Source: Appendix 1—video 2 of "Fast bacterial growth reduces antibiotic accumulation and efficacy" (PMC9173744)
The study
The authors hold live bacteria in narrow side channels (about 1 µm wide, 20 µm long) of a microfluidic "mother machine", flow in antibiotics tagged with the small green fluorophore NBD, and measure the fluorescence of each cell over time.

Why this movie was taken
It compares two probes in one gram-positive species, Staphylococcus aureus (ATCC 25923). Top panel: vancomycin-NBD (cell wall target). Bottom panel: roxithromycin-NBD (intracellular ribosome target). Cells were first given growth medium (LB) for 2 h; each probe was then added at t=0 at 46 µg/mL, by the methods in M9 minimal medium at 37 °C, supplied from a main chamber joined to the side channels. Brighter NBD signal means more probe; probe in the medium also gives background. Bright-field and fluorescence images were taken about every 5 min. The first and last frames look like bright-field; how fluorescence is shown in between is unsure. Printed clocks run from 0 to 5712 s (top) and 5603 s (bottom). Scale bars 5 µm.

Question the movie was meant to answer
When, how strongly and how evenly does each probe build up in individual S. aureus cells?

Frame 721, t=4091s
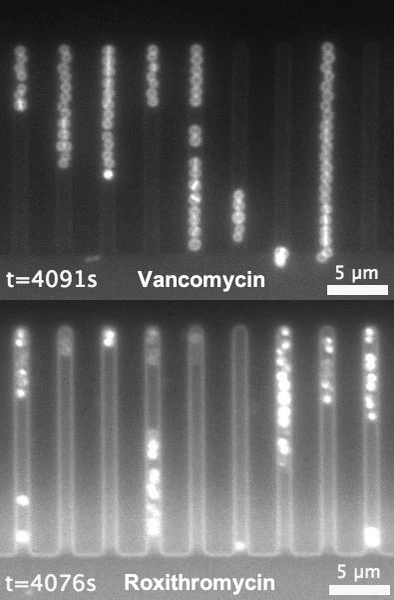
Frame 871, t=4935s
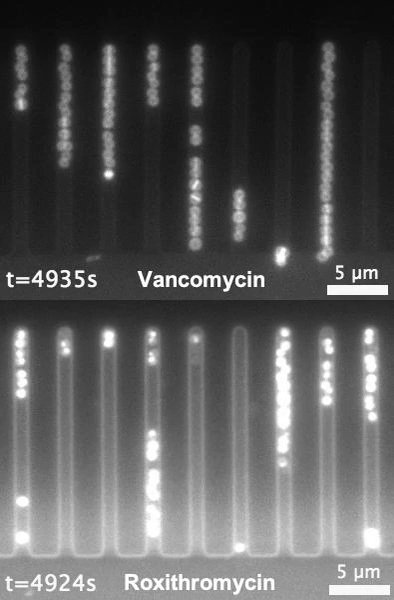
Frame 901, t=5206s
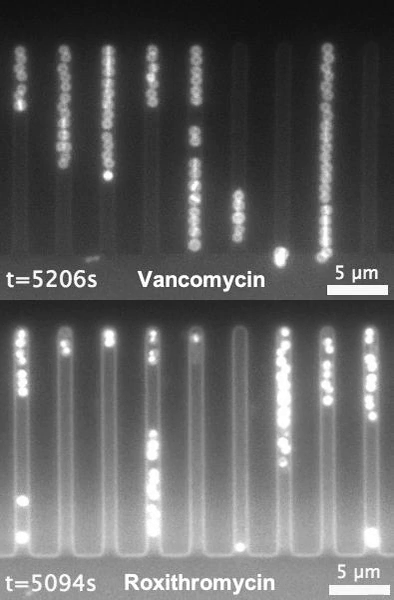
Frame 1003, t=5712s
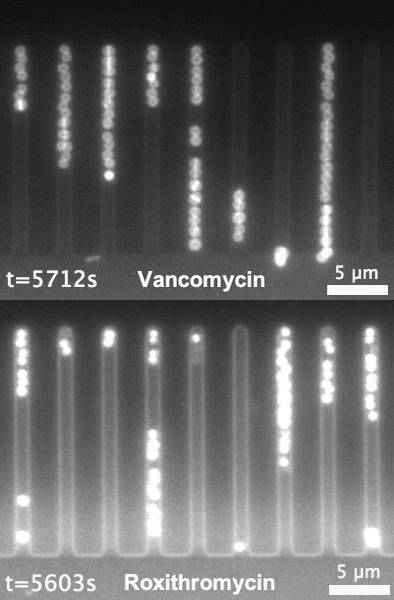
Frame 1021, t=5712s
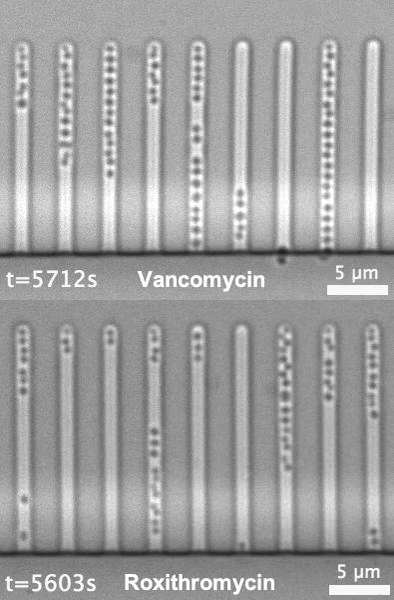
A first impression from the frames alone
Persistent low accumulators lie beside a loaded cell, nearer to the drug source. Seen: only one coccus at the closed end becomes a compact bright body, late, while the adjoining stretch stays faint to 5603 s. Final bright-field shows three cocci, so the faint stretch holds cells. Inference: the same channel and medium make supply an unlikely cause, so the cells probably differ in efflux, permeability, ribosome content or viability. Established knowledge: macrolides can be removed by efflux, and low internal drug could help cells survive. Whether the dim cells or the bright cell are the healthy ones is unknown.

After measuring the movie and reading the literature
Two late, dim cells beside a drug-filled neighbour
In one dead-end channel, two of three Staphylococcus cells, the two nearer the drug supply, were still dim when the innermost cell had filled with a fluorescent antibiotic, but both were slowly brightening when the movie stopped, and the paper already reports such late and low accumulators.

First, what is missing: these cells cannot be followed beyond 5603 s, and no viability stain, reporter, inhibitor or washout was used. Whether the dim cells would have loaded, and why they lag, is therefore untested.

What is seen: three Staphylococcus aureus cocci sit at the closed end of one roxithromycin channel. None divides. The innermost, farthest from the drug, becomes bright; the two nearer the drug stay dim. Against empty channel, they end at 116, 32 and 23 grey levels, with noise near 1.2. The pair are true outliers: 41 of 45 counted spots ended well loaded, and these two were the last of all to brighten.

'Persistent' says more than the movie can. The dim cells were slightly brighter than the medium for a long time, stayed nearly flat until about 4400 s, then rose at 19 and 12 grey levels per 1000 s. Glare can explain part of the middle cell's rise but little of the bottom cell's. Earlier in the movie, most other cells at the same level went on to load: 21 of 23 at 2575 s and 11 of 13 at 3567 s. Late in the movie the record is poorer, 1 of 3 at 4246 s and 0 of 2 at 4585 s, partly because less time remained, and one spot at a channel mouth stayed flat. Shifting other cells' traces onto these proved nothing, since a straight line fits as well. I therefore favour very late uptake at about 70%, and leave 20% for a lasting low state.

The first reader was right that supply is an unlikely cause by itself. Shielding should delay the innermost cell, as the paper's model shows, and here it is first. But the order is not a rule: in 25 neighbouring pairs the open-side cell was later in 11, earlier in 12 and tied in 2. The second movie holds the same S. aureus recording, so there is no independent repeat.

The paper reports the phenomenon. It says that some S. aureus took up very little and only by 5000 s, plots 195 cells including low ones, contrasts vancomycin, and shows a bright innermost E. coli screened by dim cells. Its growth and efflux evidence is from E. coli. An earlier probe paper points out a dark E. coli cell between bright ones and suggests similar causes. What is left as new is a small detail. The finding is real but ordinary.

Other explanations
1. Stable low accumulators (about 20%). For: the lowest two of 45, and one other spot stayed flat at a low level. Against: both were speeding up. Efflux and ribosome links in the paper are for E. coli; these cocci did not divide in 5600 s, so no sign of fast growth. 2. Dead or damaged dim cells (about 10%, may overlap the others; no viability stain, cannot be tested). For: no division. Against: the bright cell did not divide either and looks alike in bright-field. The bright cell could equally be the damaged one. 3. Supply or shielding alone: against, wrong spatial order. Neighbour pairs show no rule: open-side cell later in 11, closed-side later in 12, tied 2 of 25 (an earlier cruder set gave 19, 13 and 5). 4. Display gain or clipping: against, same frame and channel, and video 1 agrees; the 2901-3227 s clock gap precedes the event. 5. Glare alone: excluded for most of the bottom cell's signal, not for all of the middle cell's.

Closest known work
PMC9173744 (the source; passages and figures opened): same movie, phenomenon stated and plotted for S. aureus, reversed order shown in E. coli. Left as new: only that this particular pair was speeding up at the last frames, a detail. PMC8341779 (passages opened): roxi-NBD in S. aureus MSSA476 and E. coli by single-cell microfluidics; S. aureus onset near-simultaneous, speed and extent variable; a dark E. coli cell between bright ones is pointed out, with efflux, ribosomes or quiescence offered. Differs in S. aureus strain, and shows the dim-beside-bright case in E. coli. PMC6298785 (passages opened): abrupt, staggered uptake of a labelled peptide in E. coli; different drug, mechanism and species.

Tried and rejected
Glare as sole cause. Display gain or clipping (same frame and channel). Video 1 as a repeat (same recording). Closed-end-first rule (11 against 12 pairs). Trace shifting as proof of late loading (a straight line fits as well). First spot list of 54 contained close or split spots; a second attempt picked up channel walls, seen in its overlay, and its counts were discarded; replaced by the 45 of a check.

